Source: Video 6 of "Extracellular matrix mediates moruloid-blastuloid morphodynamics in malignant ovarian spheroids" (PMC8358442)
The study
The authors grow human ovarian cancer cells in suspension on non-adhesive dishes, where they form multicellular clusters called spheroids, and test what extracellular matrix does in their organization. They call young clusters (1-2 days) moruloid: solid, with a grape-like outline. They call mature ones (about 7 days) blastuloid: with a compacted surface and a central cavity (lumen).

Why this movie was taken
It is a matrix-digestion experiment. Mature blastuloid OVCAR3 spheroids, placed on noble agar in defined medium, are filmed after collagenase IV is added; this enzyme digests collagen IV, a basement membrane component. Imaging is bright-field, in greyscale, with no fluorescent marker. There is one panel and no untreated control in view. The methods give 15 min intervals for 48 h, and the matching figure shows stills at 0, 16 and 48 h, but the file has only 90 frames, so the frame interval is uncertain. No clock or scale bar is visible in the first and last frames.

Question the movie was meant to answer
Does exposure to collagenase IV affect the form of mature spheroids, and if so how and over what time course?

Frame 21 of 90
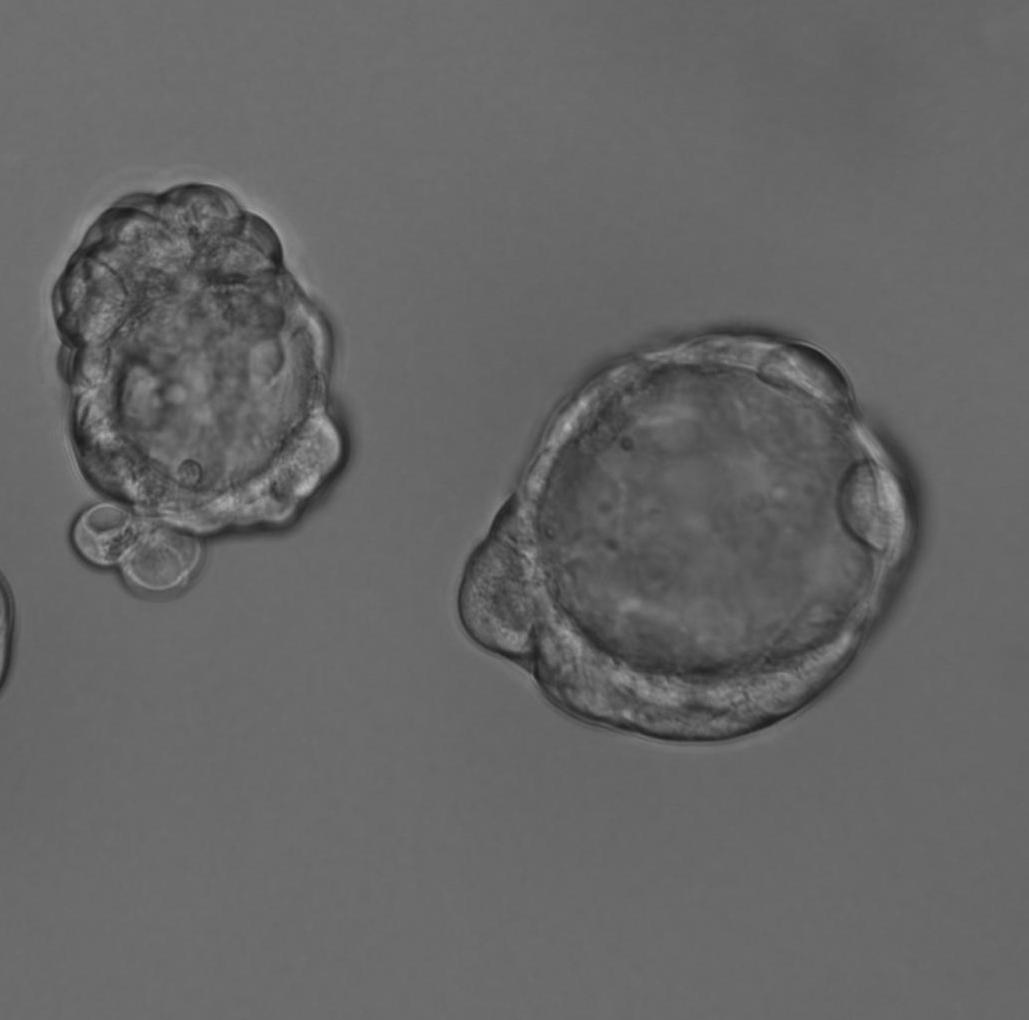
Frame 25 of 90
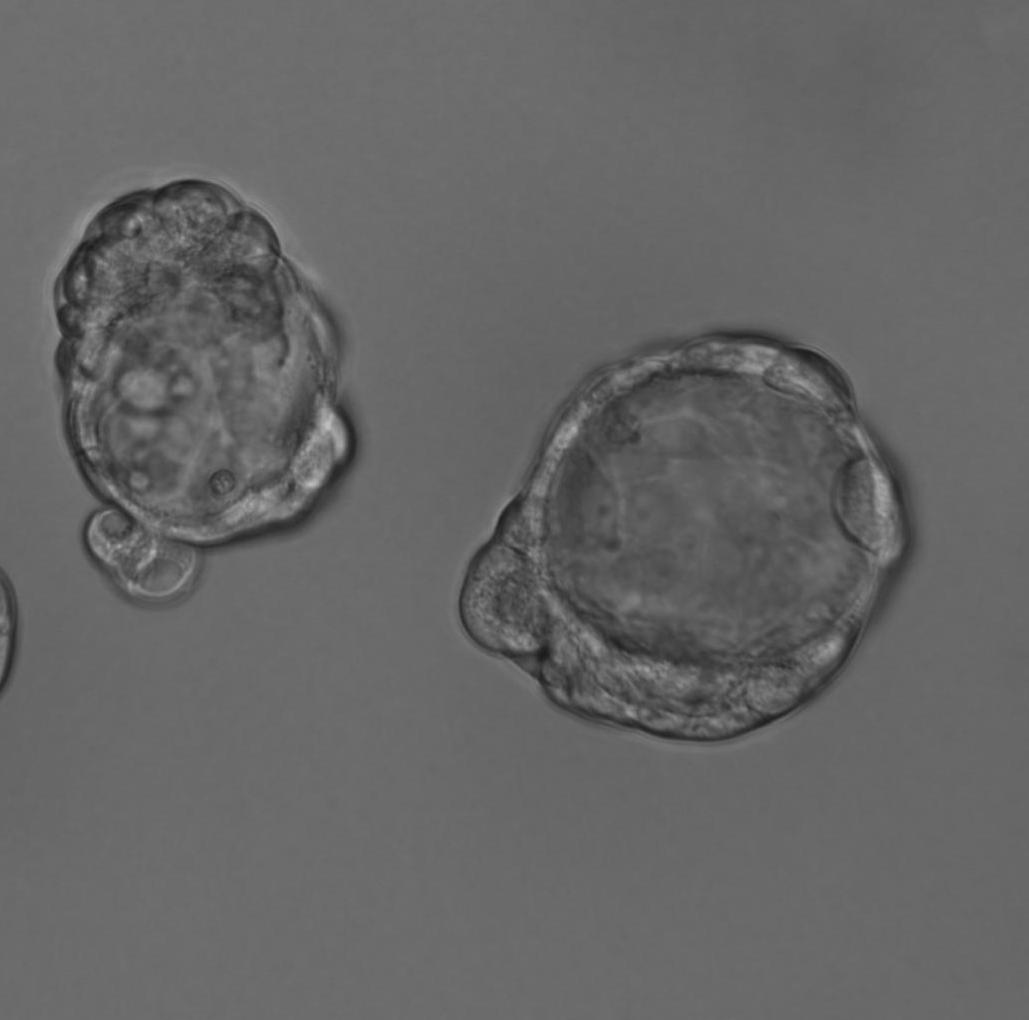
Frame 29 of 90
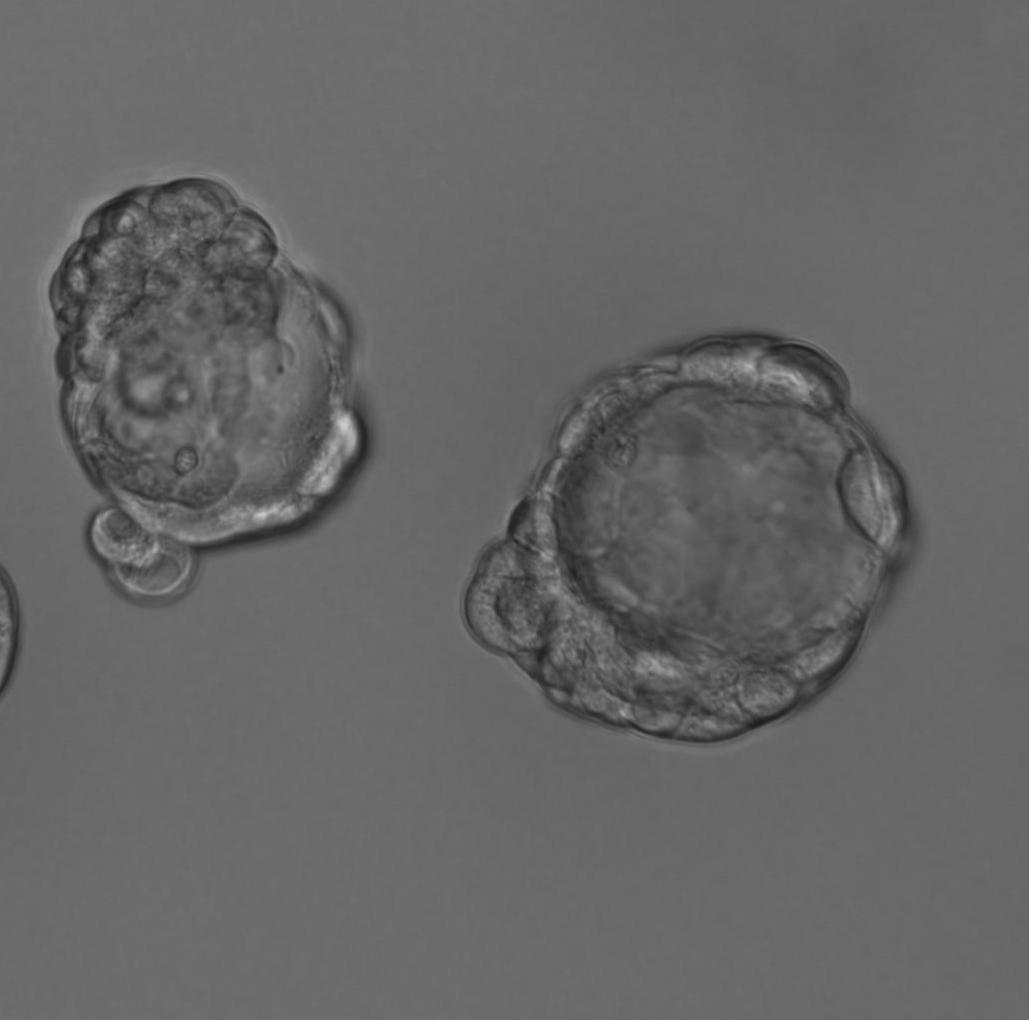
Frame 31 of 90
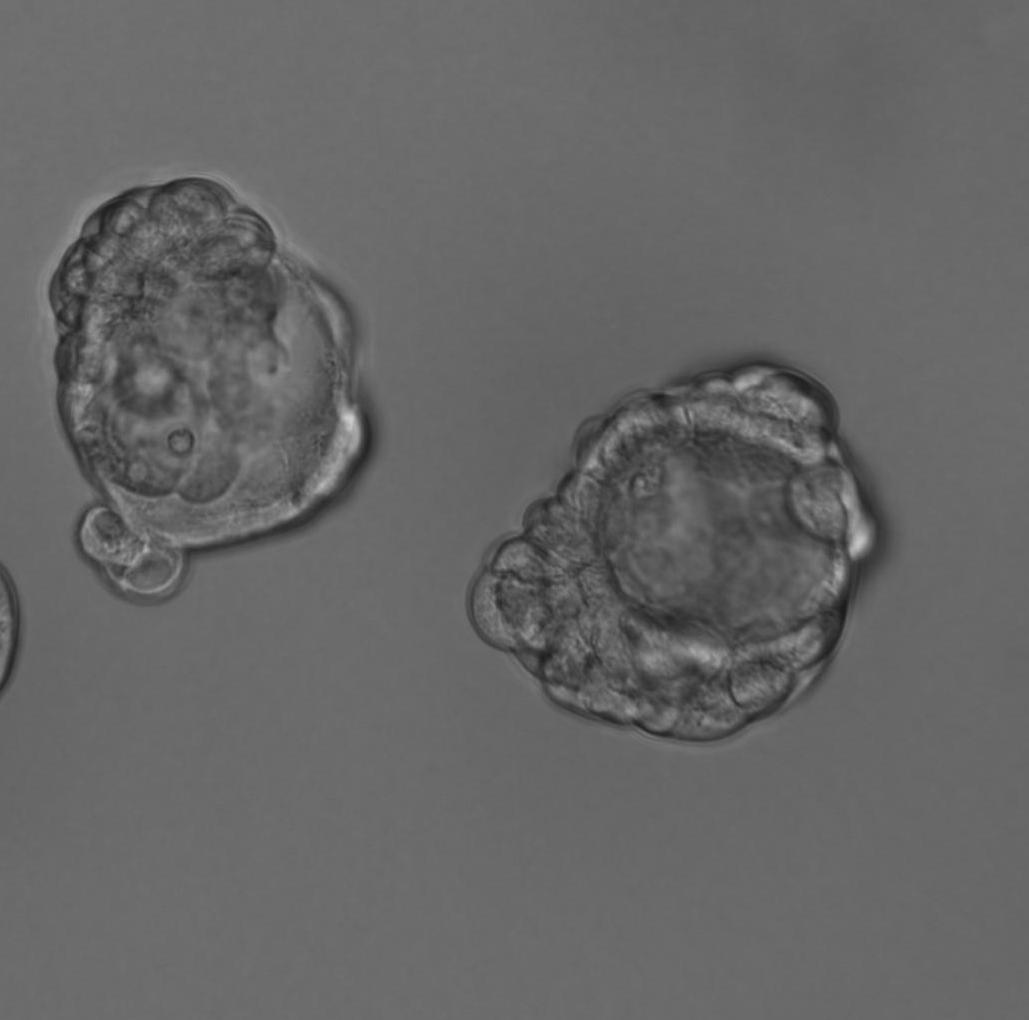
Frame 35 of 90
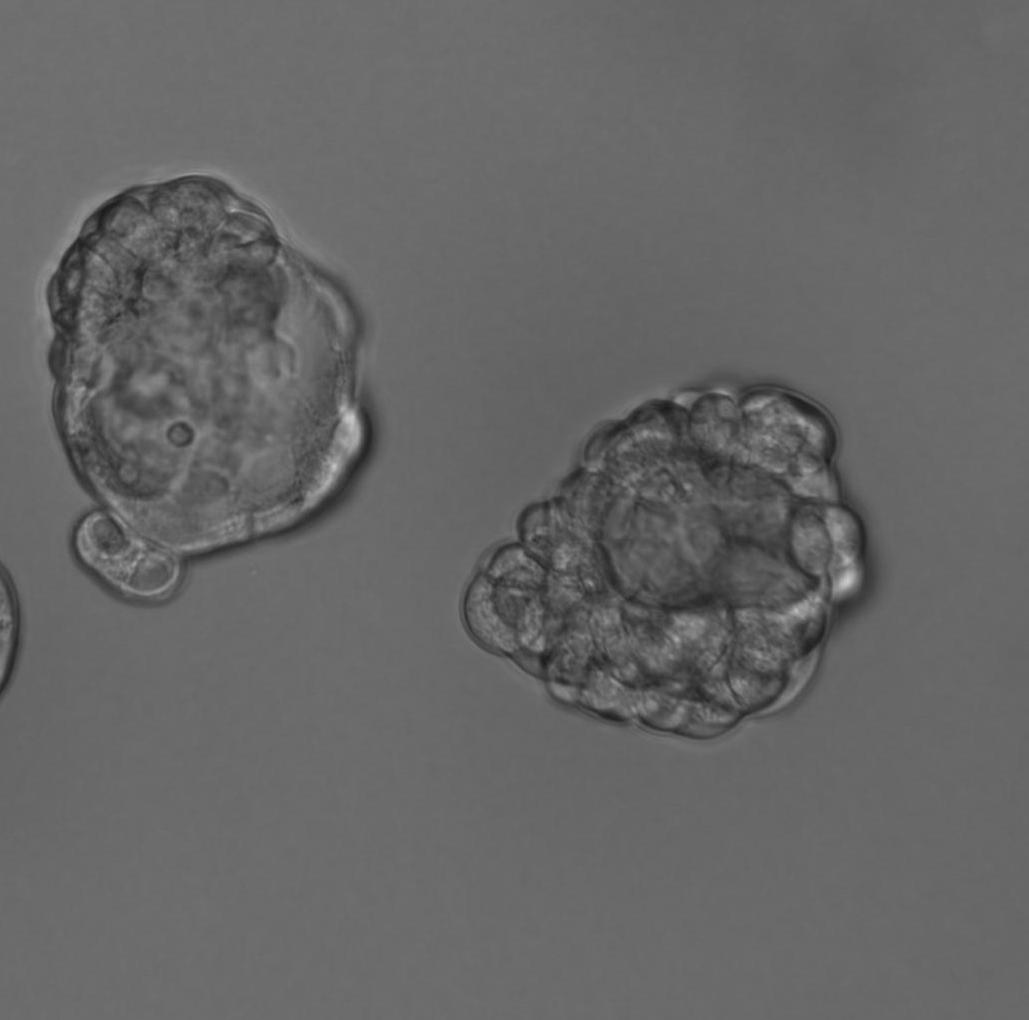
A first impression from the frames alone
Stepwise collapses with failing recovery, as if each shell loses the ability to reseal. Seen: the smaller shell shrinks suddenly at frame 21, regains its size by about frame 34, collapses at 41 and collapses more deeply at 43 without recovering first. The larger shell drops at 31, keeps deflating to 35, drops again at 38, refills only partly at 39 and loses that gain by 43. No clear cavity returns after about frame 49. Known: untreated OVCAR3 lumens also collapse and reopen, so collapse alone is not the enzyme effect. Inference: the abnormal step is failure to recover, through slower resealing, weaker junctions, reduced secretion or a wall that no longer holds tension. Progressive failure of a cyclic system is more informative than a simple loss of lumen.

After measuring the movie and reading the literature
Enzyme-treated tumour shells swell, then suddenly deflate
In one film, two of two hollow ovarian cancer clusters given a collagen-digesting enzyme first grew by about a tenth, then lost their cavities in sudden steps and stayed deflated to the end of the film; clusters without enzyme also drop suddenly and refill, and only one of the two treated clusters showed a full refill in between.

There is no enzyme-free control filmed with this movie and no second movie with enzyme, so nothing here shows that collagenase sets the timing. What can be checked is the form of the collapse.

The steps are real in 2 of 2 fully visible spheroids. The smaller loses 9% of its outline at frame 21, regrows past its former size by 40, then loses 12% at 41 and 21% at 43. The larger loses 17% at 31, with smaller falls at 35, 38, 41-42 and 49, and also at 21 and 24, which the first reader did not list. Noise in quiet stretches is below 1%, and the background does not change at the drops. No clear cavity is visible in either from about frame 50.

Both shells first grow by 10-13% over about 20 frames in enzyme, although surface cells on the smaller have already begun to round up. The paper calls the process 'a gradual and progressive depletion of lumen'; these two shells swell and then drop.

Does recovery fail progressively? The two shells disagree. In the smaller, refill after the first drop (0.72% per frame) matches earlier growth (0.75%), and it goes flat only after 52. The larger stops growing after 24 and rebounds to lower levels, as the reader proposed. A third spheroid, a sliver at the edge, drops at 44 and seems to re-expand while still in enzyme, which speaks against a general loss of recovery.

The step form is not peculiar to the enzyme. In untreated Video 4 one shell drops, partly recovers, then collapses more deeply; another collapses at 189 and refills slowly; a third looks solid for over 75 frames before opening. In Video 7, after wash-out, the lumen grows steadily and is lost again in two bouts. The long cavity-free end of Video 6 is therefore weak evidence by itself. The paper's endpoint data are what tie lumen loss to collagenase.

The favoured account, inferred, is an inflate-and-leak cycle that continues for a time and then stops holding fluid. Published work on the same spheroids shows that collapse expels lumen dye and that collagenase weakens junctional E-cadherin. Leak, reduced secretion and lost wall tension cannot be separated here. It remains a new case of a known behaviour, adding timing that the paper's three stills leave out. Figs S15-S19 were not opened. A matched control filmed at fine intervals with a lumen dye would decide it.

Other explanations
1. Graded loss of recovery with each cycle, the first reader's view (about 20%). For: large shell, 1 of 2. Against: small shell, 1 of 2, whose first recovery is complete and unslowed.
2. Ordinary cycle, last collapse just the last one filmed (about 28%). For: in untreated V4 the upper-left shell falls about 12% at 29, recovers partly, then falls about 40% at 50, the same double-drop form; the upper-right one looks solid at 12, 60 and 85 and has a lumen later, over 75 frames or about 12-19 h if the interval is 10-15 min (not stated for that file), against about 20-25 h for V6 frames 50-90; two further untreated clusters look solid at all six times checked over the whole movie, though they were not seen with a lumen first. In V7, after wash-out, the lumen is lost again in two bouts, 67-75 and 167-175. Against: both full V6 spheroids end grape-like, and the paper's group data (Fig 4F, G) show lumen loss with collagenase.
3. Reduced secretion, toxicity or medium drift (about 7%). The paper reports no viability difference (text citing Fig S16); bright field cannot separate secretion from leak.
4. Artefact: not for the large drops (flat background). The small shared drop at 21 in both shells may have a shared mechanical cause; unresolved.

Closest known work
PMC12590526 (opened, passages): nearest. OVCAR-3 blastuloids show sharp collapse and complete progressive recovery, with a time trace; collapse loses lumen fluorescein; high EDTA gives rapid collapse to moruloid; combined cell-cell and cell-matrix disruption is additive. Its Methods include a type I collagenase treatment and its Fig S4 (matrix) was not accessible, so a collagenase time course there cannot be ruled out. Same: cycle form. What is left: timing of drops and refill under collagenase IV alone.
PMC11949850 (opened, passages): collagenase removes the cavity in 75-90% of blastuloids and weakens E-cadherin staining; endpoint only.
PMC8358442 (source, opened): loss and restoration of lumen.
PMC12238380, PMC8664257, PMC5628850, PMC8956752: abstracts only, analogies.

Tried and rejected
Outline roughness was too noisy to time decompaction. First V4 boxes were misplaced and redone; V4 masks still merge with neighbours (upper-left jumps near 85-87 and 146; upper-right 147-193), so only drops seen by eye are used and mask percentages are approximate. V4 middle shell: collapse at 189 clear by eye, mask percentage diluted, refill 0.20%/frame, lower than V4 upper-left (0.36 and 0.48) and V7 (0.43-0.47), so refill in enzyme-free shells is itself variable. V4 lower-left changed by only a few percent and was not informative. V7 frames 194-196 are displaced or looped back and were dropped. Hourly refill rates are not compared because intervals are uncertain. The earlier wording that refill runs at much the same speed with and without enzyme was withdrawn for this reason.

